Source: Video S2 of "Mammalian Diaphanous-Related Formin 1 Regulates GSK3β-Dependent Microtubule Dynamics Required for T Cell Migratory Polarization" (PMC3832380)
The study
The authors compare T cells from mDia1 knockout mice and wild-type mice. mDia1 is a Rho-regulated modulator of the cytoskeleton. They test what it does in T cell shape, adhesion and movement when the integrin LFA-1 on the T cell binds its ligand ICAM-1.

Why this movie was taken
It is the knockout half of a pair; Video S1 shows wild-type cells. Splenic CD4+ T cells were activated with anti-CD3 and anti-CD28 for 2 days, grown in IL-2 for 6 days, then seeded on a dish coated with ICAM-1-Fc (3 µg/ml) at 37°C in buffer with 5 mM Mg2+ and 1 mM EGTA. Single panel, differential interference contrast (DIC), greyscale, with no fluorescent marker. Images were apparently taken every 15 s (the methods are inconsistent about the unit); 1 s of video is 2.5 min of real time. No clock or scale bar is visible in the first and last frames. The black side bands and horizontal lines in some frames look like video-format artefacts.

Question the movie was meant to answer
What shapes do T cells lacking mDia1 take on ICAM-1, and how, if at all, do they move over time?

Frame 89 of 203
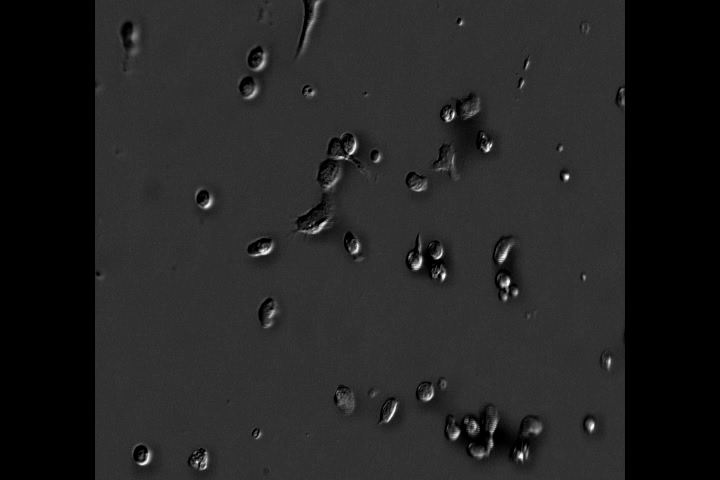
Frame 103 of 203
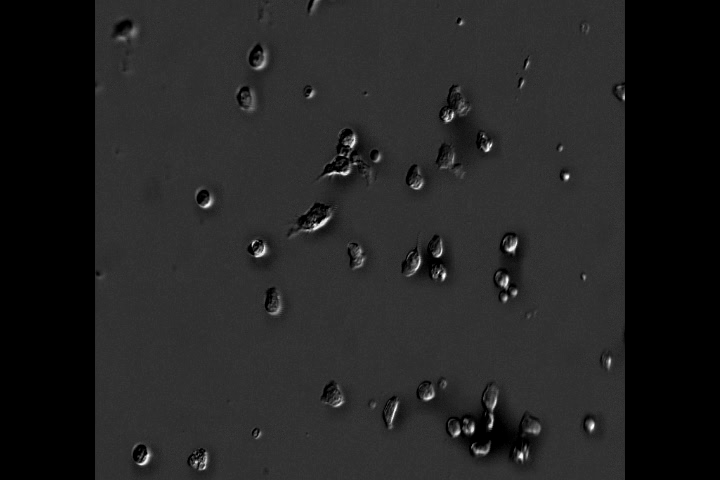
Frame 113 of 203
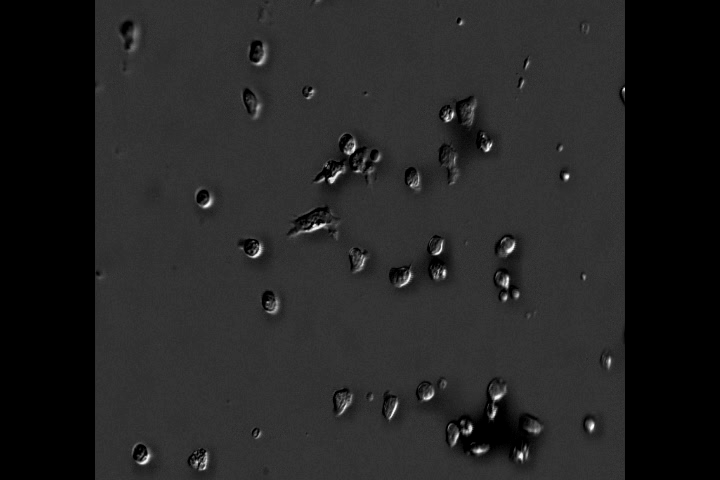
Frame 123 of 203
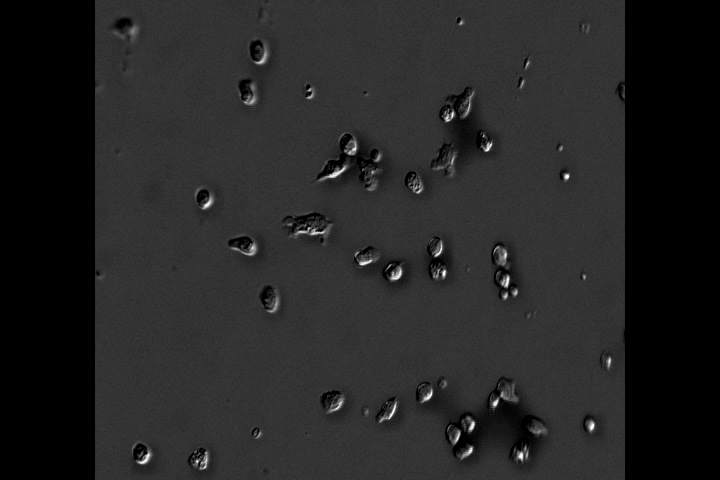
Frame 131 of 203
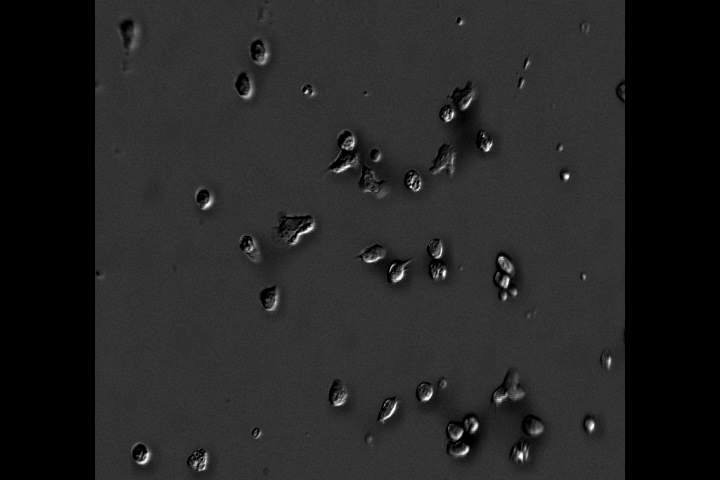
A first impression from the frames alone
The granular cell gives up its place to an arriving cell, ending its long tug-of-war. Seen: for roughly 100 frames the granular body stays beside its round partner while its tail tip is held. The spread pair's upper cell arrives near frames 87-89 and flattens against it. The granular body then leaves toward its held tip (about 104-123), and the newcomer occupies the place beside the round partner by about 131. The notes describe both moves but do not link them. Inference: contact may have triggered the reversal, either by pushing, by competition for adhesive contact with the round cell, or by contact-induced repolarisation. The order of events fits a trigger, but this is one case and could be coincidence.

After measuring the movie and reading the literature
Tethered T cell swaps places with a newcomer
In one case, a T cell lacking mDia1 and tethered by its tail turned and squeezed back along that tail about a minute after another cell pressed on it; it had also turned back once, more weakly, untouched, so contact is a possible but unproven cause.

The event is genuine, but it is one event, and the tests that would show contact caused it cannot be run on these movies. The one count available, two reversals of heading in nine first contacts, does not support a general contact effect.

What is seen. A granular mDia1-null T cell sits against a round neighbour, its tail tip fixed to one spot. It is not parked: it lies to the upper right of the neighbour (frames 16-36), then below it (40-76), then at its lower left (80-96). The upper cell of the spread pair touches it at about 85-88 and is flush by 90-91. The body reaches its furthest point at 90-92 and turns. Between about 94 and 108 it squeezes past the round cell toward its held tail while the newcomer spreads along its side; the old tail then spreads as a new front. The newcomer bridges to the round cell at 114-128 and fills the place by 130-137. This is temporary: the newcomer moves to the other side and the granular cell is back by 165-200.

Was contact the trigger? The reader's refutation, the body leaving before the touch, is not met. For a trigger: the turn follows contact by two to six frames, and the return swing (90°) is larger and faster than the one verified untouched turn toward the tail, at 51-64 (39°). My trace had suggested more untouched turns, but one earlier peak did not survive inspection. Against a trigger: that untouched turn exists, the swing began slowing before contact, and the nine contacts show no excess of reversal over non-contact windows, a small test with a baseline inflated by jitter. Competition for the round cell fails on order, since the newcomer reached it only after the body had gone. A push cannot be excluded.

Elsewhere. By eye, a second cell touched by a flattening neighbour grew a swollen tail and shifted into it at 140-176; a third pair is weaker. In the wild-type movie arriving cells slid past or turned from a resident, which stayed; no wild-type contact could be scored.

The paper reports unstable pseudopods and low straightness, and I found no mention of collisions or swaps. The nearest work I opened shows fly blood cells lacking Diaphanous repelling each other poorly, and T cells without microtubules turning spontaneously. I slightly favour a spontaneous swing with the newcomer filling the space; a contact trigger or a push is nearly as likely taken together. One cell cannot decide.

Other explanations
1. Contact-triggered reversal (contact inhibition of locomotion, or the held tail becoming the front), about 30%. FOR: timing; a larger and faster return swing than the untouched one; a second case in which a cell touched by a flattening neighbour at about frames 140-150 swelled at its tail into a dumbbell and shifted tailwards by 165-176; perhaps a third at 20-40. AGAINST: no excess of reversal over 9 contacts; one untouched turn; cases two and three were picked by eye, so 2-3 supporting cases have no proper denominator. In the main case the newcomer pressed the body's side, not clearly its front.
2. Mechanical displacement, the newcomer squeezing the body through the gap, about 15%. FOR: the newcomer elongates along the body at 94-104 as the pocket empties. AGAINST: the round partner is not visibly shoved and the old tail spreads actively afterwards. Force not measured.
3. Competition for adhesion to the round cell, under 5%. AGAINST: the newcomer bridges to it only at about 114-128, after the body had left.
4. Overlap or identity swap in DIC, under 3%. AGAINST: both cells followed from 86 to 110, every frame up to 110.

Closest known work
Nearest opened: PMC4398973 (passages read): colliding Drosophila hemocytes repel in timed stages; diaphanous mutants fail to repel actively and stay in contact longer. Same: collisions of blood cells lacking a Diaphanous formin. Differs: free fly cells, many events. It would predict weaker contact-triggered repulsion here.
PMC2808253 (passages read): T cells on ICAM-1 without microtubules turn often and lack a stable uropod; ROCK-inhibited T cells keep long tails stuck to the substrate. Same: unstable polarity and tethered tails. Differs: drugs, no collision analysis in the passages read.
PMC8595366 (abstract only): weakly polarised neutrophil-like cells reorient easily, a strong rear resists.
PMC5161303 (abstract only): collisions end in reversing, sticking or walking past; a model.
PMC6143661 (abstract only): LFA-1/ICAM-1-dependent T cell clusters.
Left as new: only the single observed sequence, a tethered mDia1-null T cell leaving along its own tail after contact and being replaced beside its partner.

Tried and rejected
- My first base rate counted every turn in the edge-angle trace. The recheck showed the peak at 28 is probably the round partner's edge, so I no longer claim several untouched swings toward the tail, only one verified. This weakens the spontaneous reading, and I lowered it from 60% to 50%.
- The trace is also contaminated late (jump at about 103, saturation after 175).
- The automatic gap reaches about 8 px at 47-53 although the newcomer is clearly farther away by eye; probably the nearby small round body. It also loses meaning once the cells merge after about 86.
- A kymograph along the tail mixed in the newcomer after about 95.
- Automatic tracking merges clusters; 9 contacts in the knockout, none in the wild type. At a 12-frame lag, 2 of 8 reversed against 65% of 871 windows. The baseline is inflated by jitter, so I do not claim that contact suppresses reversal.
- Needed but not possible here: many aligned contacts in both genotypes, or micromanipulation.

